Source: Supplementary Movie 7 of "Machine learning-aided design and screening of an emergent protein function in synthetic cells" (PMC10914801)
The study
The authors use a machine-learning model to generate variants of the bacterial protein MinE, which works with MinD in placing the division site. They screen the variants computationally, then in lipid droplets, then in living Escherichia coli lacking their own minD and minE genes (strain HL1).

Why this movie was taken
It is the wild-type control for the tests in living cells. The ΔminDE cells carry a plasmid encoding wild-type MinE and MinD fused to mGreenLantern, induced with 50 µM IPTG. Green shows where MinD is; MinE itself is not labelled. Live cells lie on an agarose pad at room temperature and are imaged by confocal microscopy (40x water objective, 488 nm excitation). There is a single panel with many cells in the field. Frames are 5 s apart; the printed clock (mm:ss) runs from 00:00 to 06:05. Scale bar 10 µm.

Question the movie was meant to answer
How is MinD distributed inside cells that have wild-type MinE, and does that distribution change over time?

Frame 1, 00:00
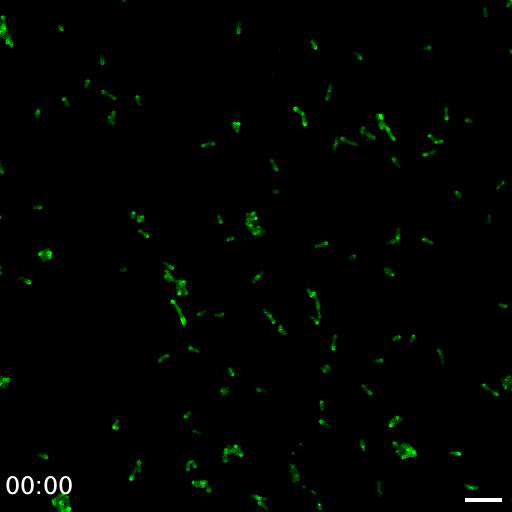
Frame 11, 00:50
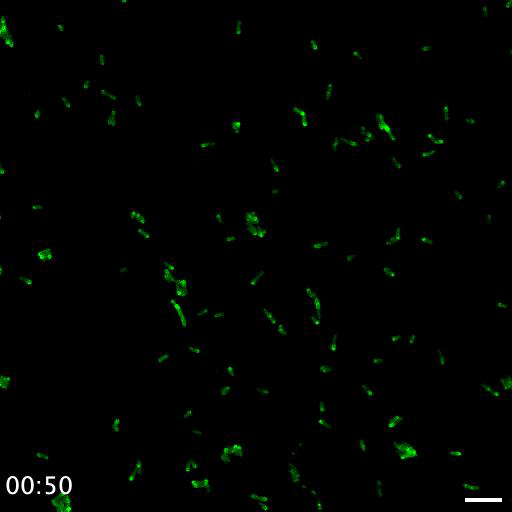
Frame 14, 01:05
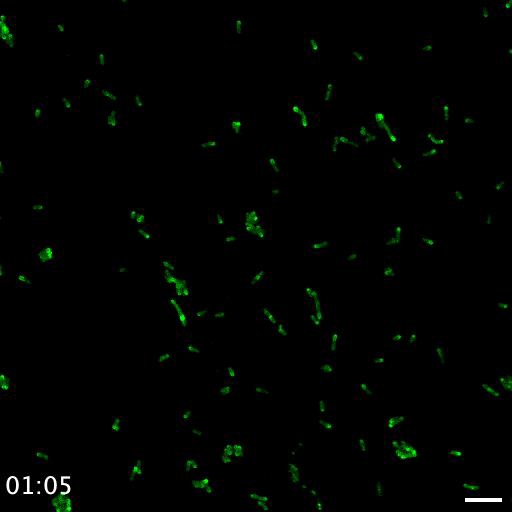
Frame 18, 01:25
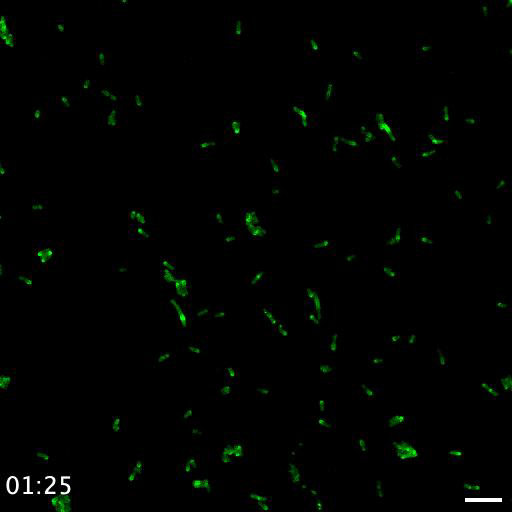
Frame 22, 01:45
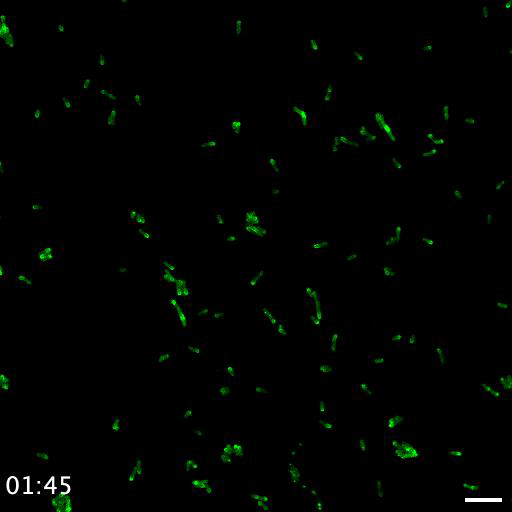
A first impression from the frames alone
One cell alternates between oscillation modes in a nearly time-symmetric order, as if two modes were beating. Seen: MinD's main zone moves through off-pole far zone (to about 00:30), cluster-facing half (00:35-00:50), off-pole far band (to about 01:35), cluster-facing half (01:45-02:10), far-tip cap (02:20-02:50), middle band (03:00-03:20), far-tip cap (03:30-03:55), cluster-facing half (04:00-04:20), off-pole far zone (04:30-05:05), cluster-facing half (about 05:15-05:30), off-pole far zone (05:45-06:05). The order reads almost the same backwards around the middle-band episode. Established: pole-to-pole patterns give way to middle-to-poles patterns in longer cells. Inference: at an intermediate length both modes may run together with different periods, giving a slow beat of several minutes. Random hopping between two stable patterns would give no such order. Only one possible beat is recorded, so chance is a serious alternative.

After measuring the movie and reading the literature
One long bacterium keeps rearranging its MinD pattern
In one unusually long E. coli cell the division-placing protein MinD swaps ends about every 67 seconds but gathers at different spots from cycle to cycle; this is best read as shifting between known neighbouring patterns, and the proposed beat between two rhythms is not supported.

MinD in E. coli normally swings from pole to pole; in longer cells it alternates between the middle and both poles. The first reader singled out one cell whose MinD zone moved through several places in an order that read nearly the same backwards, and proposed that two modes were beating. The test the beat most needs came out against it, and a second, recurrence, cannot be run on a six-minute film.

What is seen, in one cell and 11 half-cycles, is real. A kymograph along the 8.1 µm cell reproduces the listed episodes; drift, saturation and fading do not explain them. The halves exchange protein (r = -0.90) while the total stays nearly constant. Two corrections matter. The reader overlooked a cap at the cluster-facing tip that flashes about once a minute, and several flashes have no mirror partner. And one steady clock runs beneath the changing places: 66.7 s, explaining 81% of the end-to-end component.

The mirror order is weak evidence. Its reversal correlation, 0.62, is reached by 3.8% of shuffles, but the cell was chosen by eye for this feature, and if the middle episode must lie between two tip caps one in five orders is a palindrome. The beat requires symmetric and antisymmetric parts with their own steady periods; 71 and 67 s cannot be separated, and the two halves of the film disagree. In its favour, a fit with 67 and 98 s explains 45% of the variance, but 6.7% of shuffles do as well.

Other cells narrow the claim. Of 19 objects of at least 5.3 µm in two movies, only two repeat poorly from cycle to cycle: this cell and a Movie 3 object that looks like two cells end to end. None of the other 18 combines irregular rhythm with mirror order. So the behaviour is unusual even among long cells, and length alone does not explain it. One 8.2 µm object in Movie 3 keeps or skips its far tip for irregular stretches, a looser relative only.

The source paper shows regular short-cell oscillations (Fig. 3c, Supplementary Fig. 9), and its wild-type period plots stop short of this length (Fig. 4c, Supplementary Fig. 11d). The ingredients are known: transitions that look like a superposition of the two modes (PMC4446092), coexisting patterns and asymmetric cycles near 9 µm (PMC4923923), and a wavelength near 8 µm (PMC12263437).

I read this as one oscillator that re-sites its zones near the boundary between two known patterns, at about 60%. The cause (noise, neck, nucleoid) is untested. What is left as new is a return between patterns within minutes, in one cell.

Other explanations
Two modes beating with separate periods (about 10%). Tests needed: (a) each spatial part has its own steady period: came out against. Best periods below 130 s are 71 s (symmetric, R2 0.18) and 67 s (antisymmetric, R2 0.37), not separable in 370 s, and the two halves of the film disagree (146 and 128 s; 109 and 66 s). (b) recurrence of the beat: cannot be tested, one possible cycle only. (c) other cells: 0 of 18 other objects of 5.3 µm or longer combine irregular rhythm with mirror order. For it: a two-frequency fit within 40-130 s picks 67 and 98 s (45% of variance, a beat near 210 s); 6.7% of 60 shuffles do as well (median 38%, maximum 47%). Reversal r beats 96% of shuffles.
Local bias from neck, nucleoid, cell-cycle stage or an unlabelled slow change (about 20%). For: a neck 1-1.5 µm from one tip, and few other long cells behave this way. Against: the pattern returns within minutes. Not testable without markers.
Two cells end to end or a closed septum (about 5%). For: such a pair in Movie 3 gives an irregular kymograph. Against: halves exchange protein at r = -0.90, and a zone moves from tip cap to near band at frames 24-25 and 49-51.
Focus or compression artefact (below 5%): position and total steady, zones span several pixels and frames.

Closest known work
Nearest: PMC4446092 (opened): fully labelled MinD in growing cells changes from first- to second-order 'breather' mode at about 4.8-7.2 µm; one class of transition looks like a superposition of both modes, the other is sudden; the model shows occasional side-switching of midcell antinodes. Same: mixing or switching of the same patterns. Differs: a one-way change with growth; here one cell leaves and returns within 6 min. That return is all that is left as new, in one cell.
PMC4923923 (opened in passages): multistability and transitions in shaped cells; an 8.8 x 2 x 1 µm cell has a few asymmetric cycles before settling into stripes; simulated 6.5 µm cells switch from stripes to pole-to-pole after about three cycles. Differs: settles, not back and forth.
PMC12263437 (opened in passages): wavelength about 8 µm; standing, travelling and mixed patterns; change of pattern expected when cell length nears the wavelength.
PMC1484588 (opened in passages): stochastic model with unevenly filled stripes from small timing differences.
Searches found no paper on a Min mode beat and did not return the paper on Min fluctuations and cell length that I looked for by title, so that work was not checked.

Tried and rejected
Reversal score alone: regular objects score up to 0.90 because any regular alternation is reversible, so it is no sign of beating unless the rhythm is also irregular. Spatial modes 2 and 3: several broad peaks, no clean second period. Two-frequency fit without a band limit chooses 240 s + 67 s (51%), i.e. slow drift on one clock. Drift, saturation and duplicate frames dismissed. My earlier view that other cells of this size commonly slip in the same way did not survive the count. The 8.6 µm object here (slip around frames 60-70, repeat r 0.60) looks like touching or overlapping cells and is not counted as a repeat. In Movie 3 brightness and sharpness jump near frame 13, so its 8.2 µm object's first tip switch may be a refocus; switches near 48, 60 and 92 are visible. Four short objects (1 in Movie 7, 3 in Movie 3; below 4 µm) combine low repeat and reversal r of at least 0.6; not inspected.

